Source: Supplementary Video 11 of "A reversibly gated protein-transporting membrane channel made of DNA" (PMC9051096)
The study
The authors build a large DNA origami channel with a hinged lid, designed to be opened by DNA key strands and closed again by reverse key strands. Cholesterol anchors are added for membrane attachment. They test it with dyes and proteins on synthetic giant unilamellar vesicles (GUVs); no living cells are involved.

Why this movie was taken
It is the GFP test of the "dynamically closed" channel with cholesterol: lid opened with key, then treated with reverse key, with GFP added afterwards in a separate experiment. Other movies cover lidless, closed-lid, open-lid and cholesterol-free versions. Green is GFP (about 2 µM, supplied outside the GUVs); red is the Cy5-labelled DNA channel (about 20 nM). GUVs are POPC, settled on the slide bottom. Single-panel confocal view, 40× objective, 37 °C; 13 frames, printed clock (hh:mm) from 00:00 to 03:00. A scale bar is drawn, but its length is not stated for this movie.

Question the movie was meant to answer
How do the GFP signal inside and outside the vesicles and the channel signal behave over 3 h with the re-closed channel?

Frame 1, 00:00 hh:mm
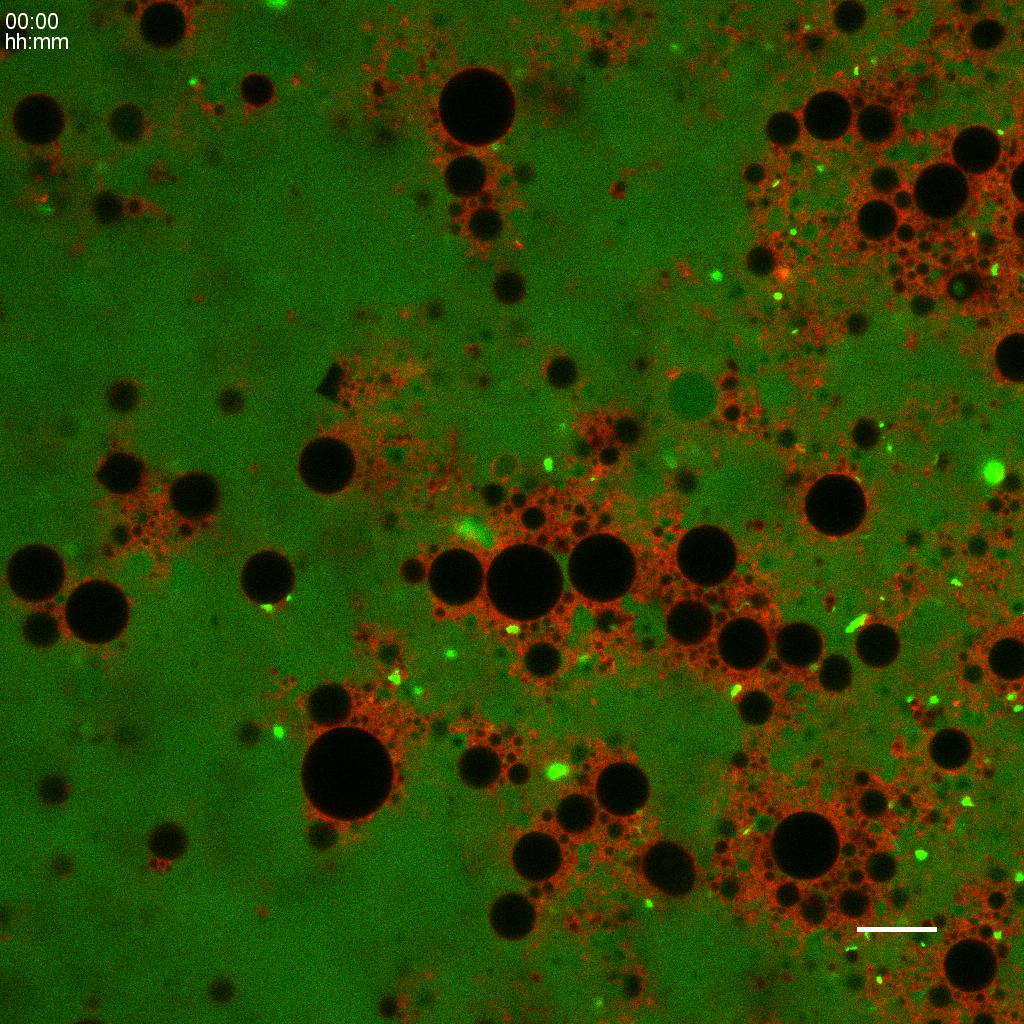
The system is a set of POPC vesicles, each a sealed bilayer around a water-filled lumen, with GFP supplied outside and Cy5-labelled DNA channels held at the membrane by cholesterol anchors. A folded protein of about 27 kDa barely crosses an intact phospholipid bilayer, so GFP should enter only through a pore wide enough for it or through a membrane defect. Here the lids were opened with key strands and treated with reverse key before GFP was added. The test is whether the lumens stay empty, as expected if most channels have really closed, or slowly fill through lids left open, membrane leaks or gaps around the DNA.

At the start, GFP fills the medium while nearly all large lumens are almost black, so these membranes are intact and little protein has entered. A few vesicles are exceptions: one right of centre already holds GFP near the outside level, probably through an early leak or rupture and resealing. Channel signal outlines many GUVs and is strongest among the crowded small vesicles around them, showing that the DNA associates with lipid; it cannot show whether a channel spans the bilayer or has its lid shut. The compact GFP-bright bodies are probably protein aggregates, perhaps lipid-bound.

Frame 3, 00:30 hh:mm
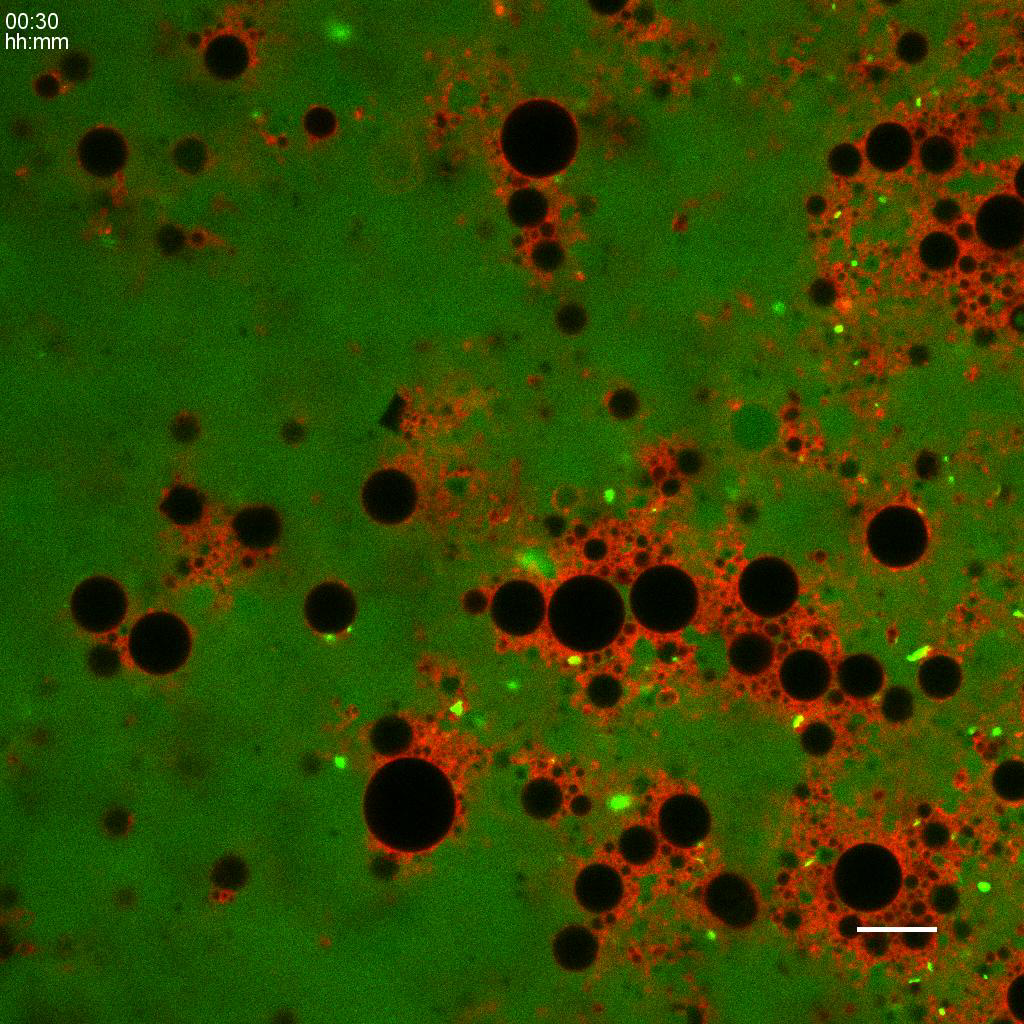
The large POPC vesicles still exclude GFP after 30 min: lumens that began nearly black stay so, while GFP in the medium remains at much the same level. A few protein-wide pores per membrane should let GFP in over minutes to hours once they are inserted, but this is too early to judge the lids. In the paper's companion movies with open lids or no lid, the dark vesicles that can be followed also stay dark at this stage. The vesicles keep their sizes and neighbours, with no sign of bursting or fusion among those followed; the whole field has merely shifted together. The vesicle already holding GFP is essentially unchanged, which fits early filling better than a leak now under way.

Meanwhile, Cy5-labelled channel signal climbs step by step, by roughly a quarter, along the large GUV rims and in the main small-vesicle cluster. Small vesicles show slightly narrower profiles, as if the section had moved a little above the settled lipid, and that would not be expected to strengthen the carpet. Cholesterol-anchored DNA is therefore probably still binding lipid from solution, so far without GFP entry.

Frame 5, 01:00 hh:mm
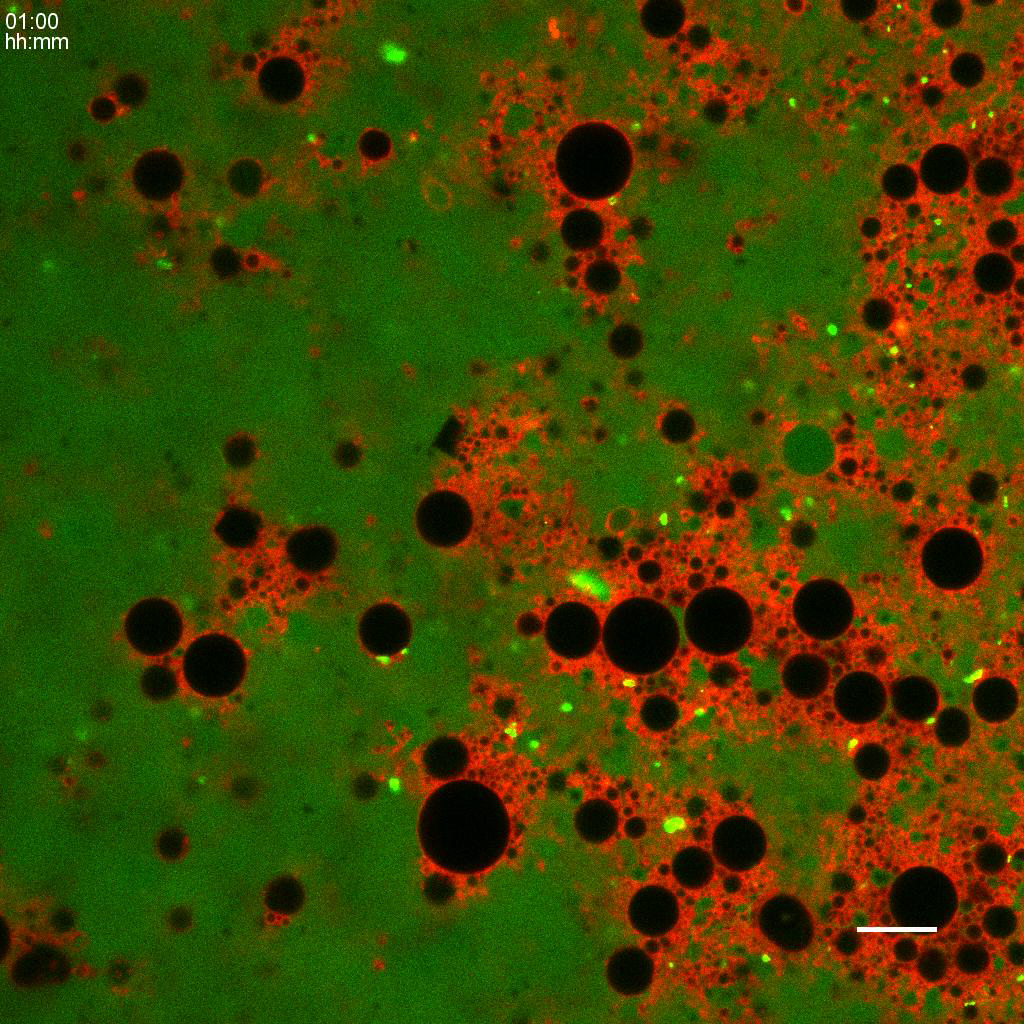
The POPC membranes still hold back GFP at one hour: every large lumen I can follow remains nearly black beside GFP-filled medium, with no sign of filling. These vesicles keep their size, roundness and neighbours as the field drifts, so the exclusion comes from intact bilayers that have not burst and resealed.

Channel signal rises in every frame from 00:30 through 00:45 to 01:00, when it covers more of the small-vesicle carpet and outlines the large GUVs more strongly. Rims of the large clustered GUVs are now some 40% brighter than at the start. Small vesicles have only regained about the width they had at 00:00, so focus cannot explain most of this gain; continued DNA binding is the better reading. A slight move toward the settled lipid, which sharpens the GFP-bright bodies, may add to it.

The GFP-filled vesicle keeps its lumen near the outside level and now shows a clearer channel rim. Dark neighbours carry similar rims, so bound channel alone does not predict GFP entry. An oval GUV near the lower edge now shows one small GFP spot with some channel signal inside its dark lumen, probably a nested vesicle or inward bud.

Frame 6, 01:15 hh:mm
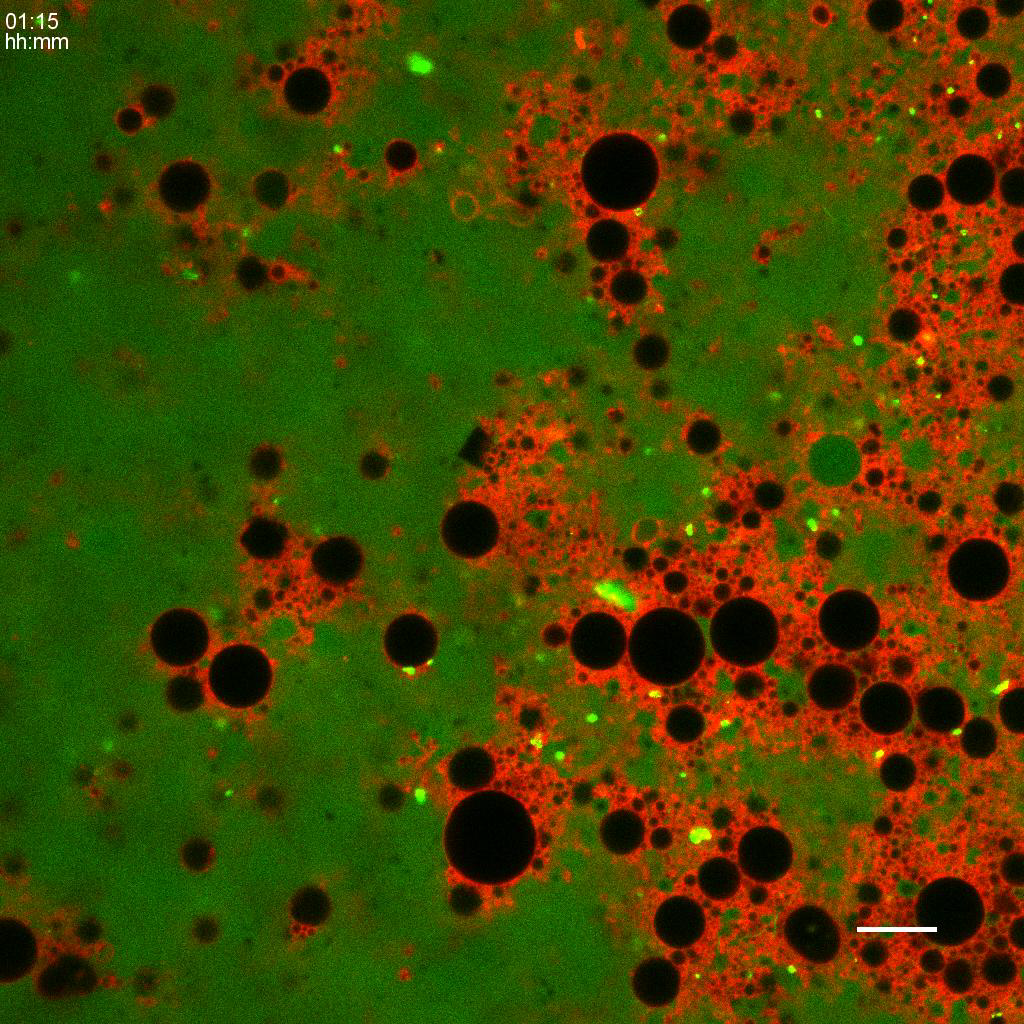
The large POPC vesicles keep excluding GFP at 01:15. The lumens I can follow stay nearly black, at unchanged sizes and among the same neighbours, while the whole field drifts together. Channel signal is modestly stronger in the small-vesicle carpet and along GUV rims. Further DNA binding or a slight focal change could explain it, but no GFP entry accompanies it. The dim lumens of some smaller vesicles also do not brighten, so their haze is more likely light from above or below than slow filling.

The long-filled vesicle keeps its lumen near the outside level. A few thin, channel-rimmed rings also enclose GFP at about the medium level. One, among the sparser vesicles, goes from oval to rounder, with a faint loop now beside it. This is probably a slack, leaky or resealed membrane, or a changed optical section through one. Because these interiors were already GFP-filled, they offer no evidence of new channel opening.

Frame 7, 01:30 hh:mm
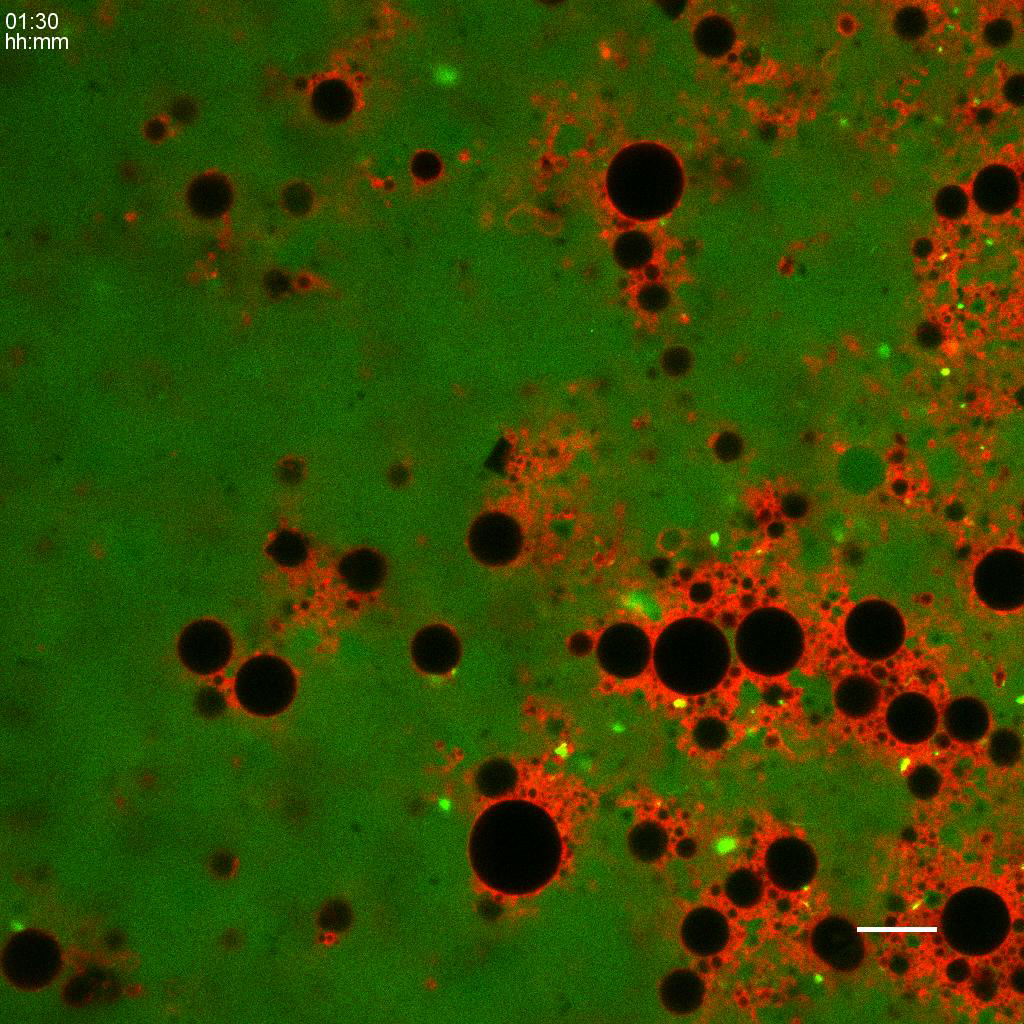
The large POPC vesicles still exclude GFP at 01:30. Their lumens stay nearly black against GFP-filled medium, so 90 minutes have produced no detectable filling through the bound channels.

Channel signal retreats in places, with the small-vesicle carpet breaking into patches and fading between the GUV clusters. This is probably not DNA leaving the membrane: small vesicles and GFP-bright bodies blur together, and several smaller GUVs show narrower, hazier profiles while the largest keep their full width. That pattern fits an optical section moved slightly above the settled lipid, past the equators of the small vesicles. Rims of the large clustered GUVs, which such a shift affects least, even brighten a little. The dip therefore does not undo the case for continued DNA binding. It also means that the haze in these small lumens is no evidence of GFP entry.

The GFP-filled vesicle stays near the outside level, although its channel rim fades. The thin ring that had rounded up moves by about its own width since 01:15 and now lies against the faint loop beside it, so its outline looks irregular. The two membranes may have come to adhere, perhaps through lipid or DNA, but overlap in depth could look the same.

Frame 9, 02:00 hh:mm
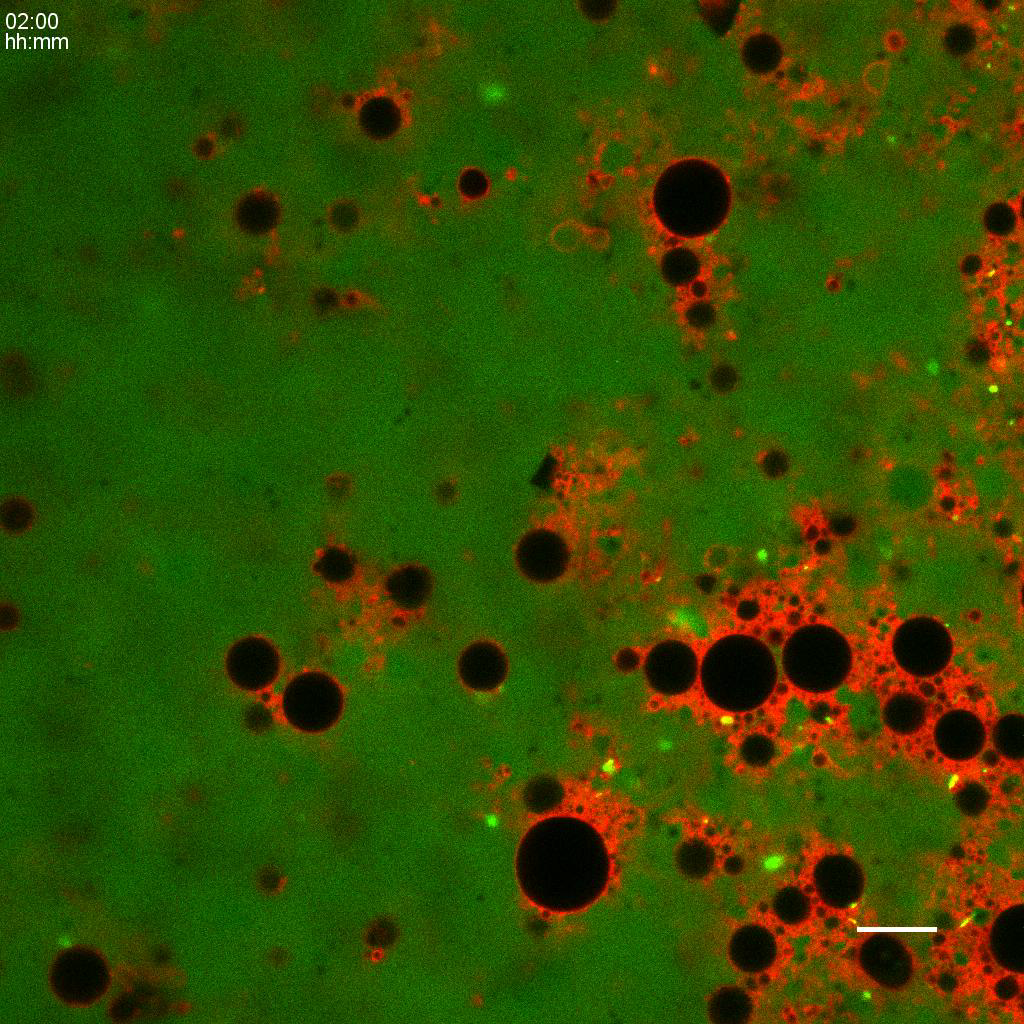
The POPC bilayers still hold GFP out at two hours: the large lumens remain nearly black, and their sizes and neighbours persist as the whole field drifts together. Several small, sharply focused lumens embedded in channel-rich lipid also stay dark. They are weaker evidence than the large ones: a small vesicle fills faster once it has a pore, but its small membrane area makes it less likely to have one. In the paper's companion movies with open lids or no lid, many small vesicles stay dark, yet clear numbers of large ones have filled by this time. The darkness of every large lumen followed here therefore argues against widespread conducting channels.

Channel signal shows little net change in the carpet around the main GUV clusters, while the rims of the largest vesicles hold or brighten slightly. Some medium-sized vesicles grow hazier while the largest stay crisp, so focus has probably moved further above the settled lipid.

The GFP-filled vesicle keeps its lumen near the outside level. The thin ring beside the upper large GUV has a rounder outline by 01:45 and at 02:00, with a side lobe where it meets its neighbour. This repeated shape change favours a slack, deformable membrane, though a shifting section could contribute.

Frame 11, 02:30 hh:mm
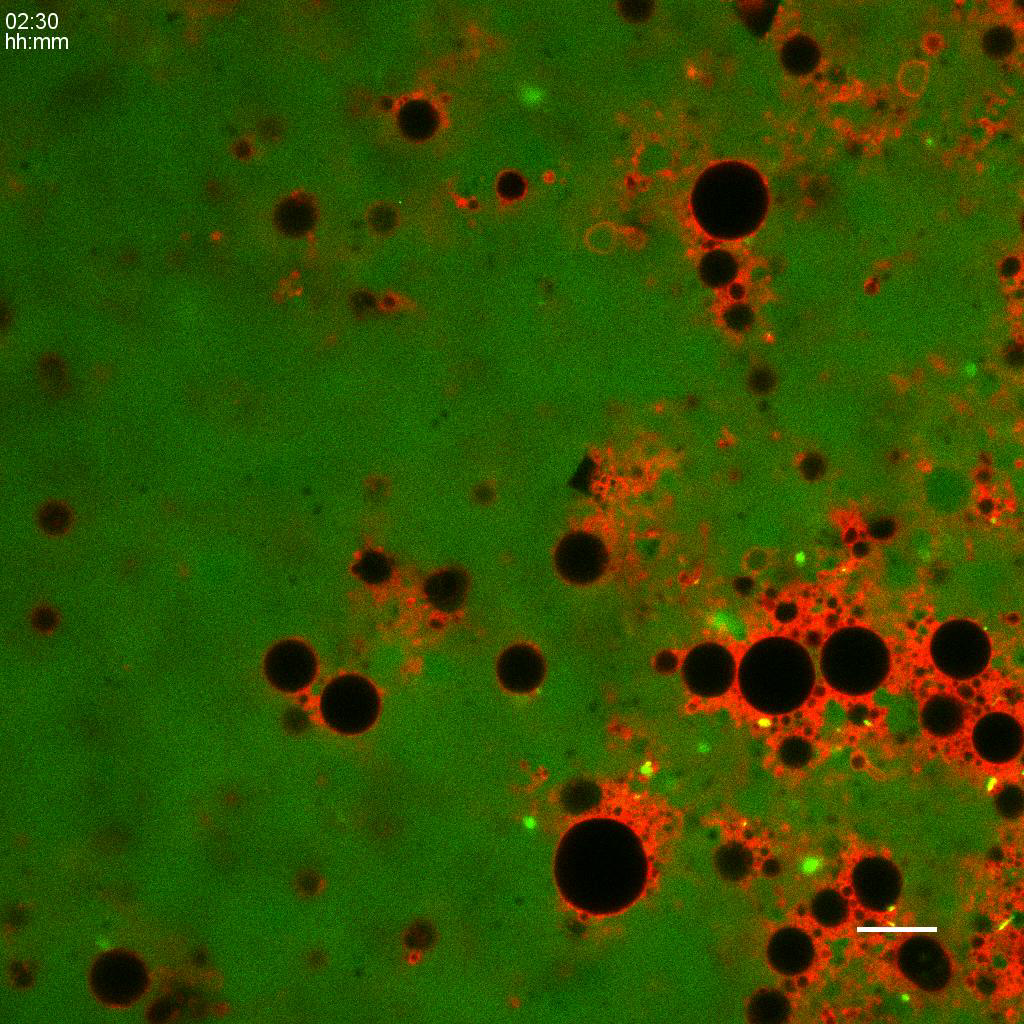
The POPC bilayers still keep GFP out at two and a half hours, with no new filling, bursting or fusion among the vesicles I can follow. The large lumens stay nearly black at unchanged sizes, and the small sharp ones within the channel-rich lipid stay dark too. Channel signal around the clusters strengthens at 02:15 and eases again by 02:30 as small vesicles widen and then narrow, so that swing is probably focus. The membranes keep their bound DNA without any detectable rise in permeability. In the paper's open-lid companion movie, about half of the initially dark vesicles followed have filled by this time, so the exclusion here fits lids that have re-closed.

The GFP-filled vesicle holds its lumen close to the outside level; its profile widens at 02:15 and narrows again by 02:30, following focus like its neighbours. Its interior shows less Cy5 haze than its surroundings, so its GFP probably did not come with much DNA, although nearby out-of-focus lipid could create that contrast. The thin ring beside the upper large GUV lengthens at 02:15 and is rounder again at 02:30, while a similar ring near the top edge opens from a flattened loop into a fuller outline, again as expected of slack membranes.

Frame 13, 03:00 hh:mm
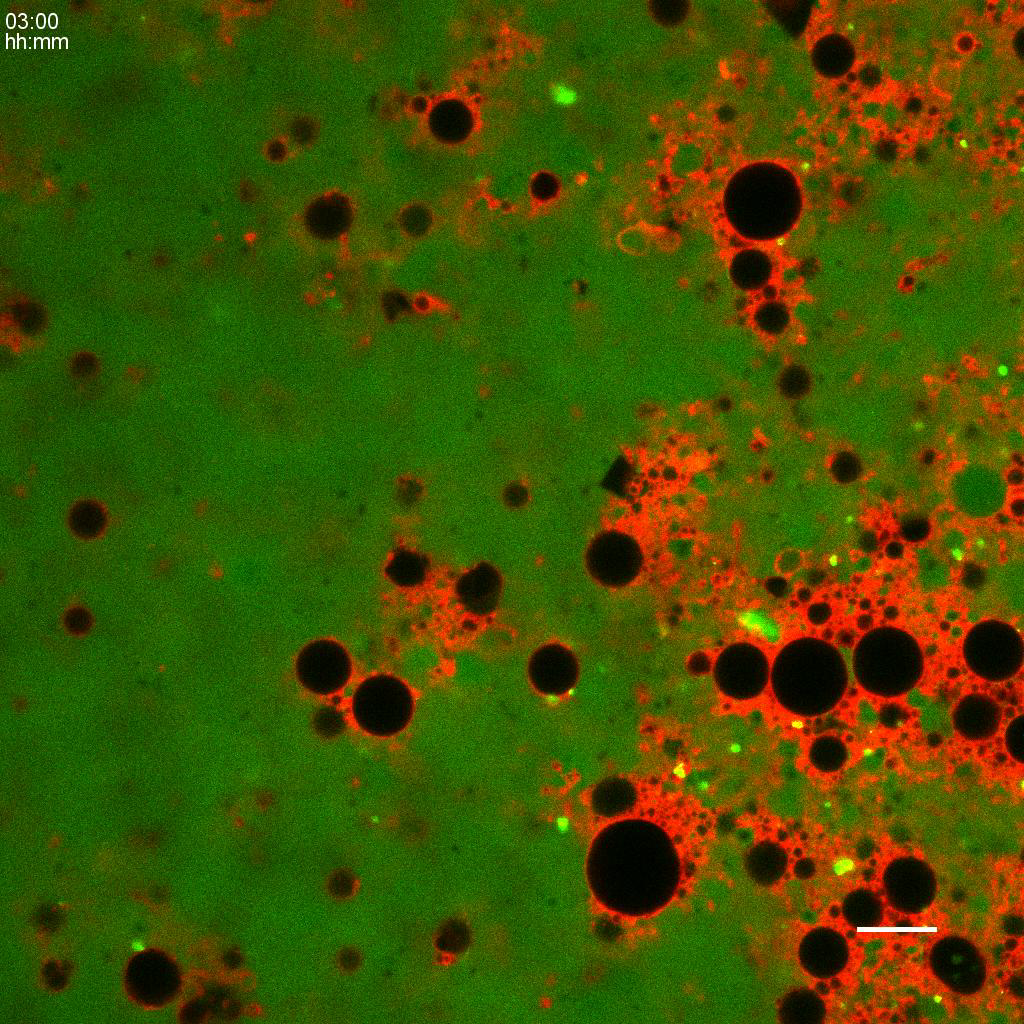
The POPC bilayers finish three hours still excluding GFP. The large lumens remain nearly black, and as small vesicles come into sharper view in the lipid carpet, many of their lumens are dark too, despite dense channel around them.

Channel signal rises at 02:45 and again by 03:00, as small vesicles and GFP-bright bodies sharpen, so the optical section has probably moved back toward the settled lipid. Most small vesicles are now about as wide as at 02:15, yet the carpet is about a tenth brighter, so slow DNA binding may add to the rise.

One oval GUV near the lower edge, which held a single visible GFP spot from about 01:00, now shows several brighter ones inside a lumen that stays dark. The spots carry some channel signal too. They are probably nested vesicles or inward buds holding outside medium, not leakage through the outer membrane. The GFP-filled vesicle still follows the outside level, and the thin ring beside the upper large GUV draws out toward its side lobe, as a slack membrane might.

The re-closed sample therefore shows channel-rich membranes without detectable GFP entry. In the paper's companion movies, over half of the dark vesicles followed fill with open lids and over a third without a lid, while none fill with lids closed from the start. Channels that only rarely insert are thus less likely than shut lids here, although insertion in this sample is not seen directly.

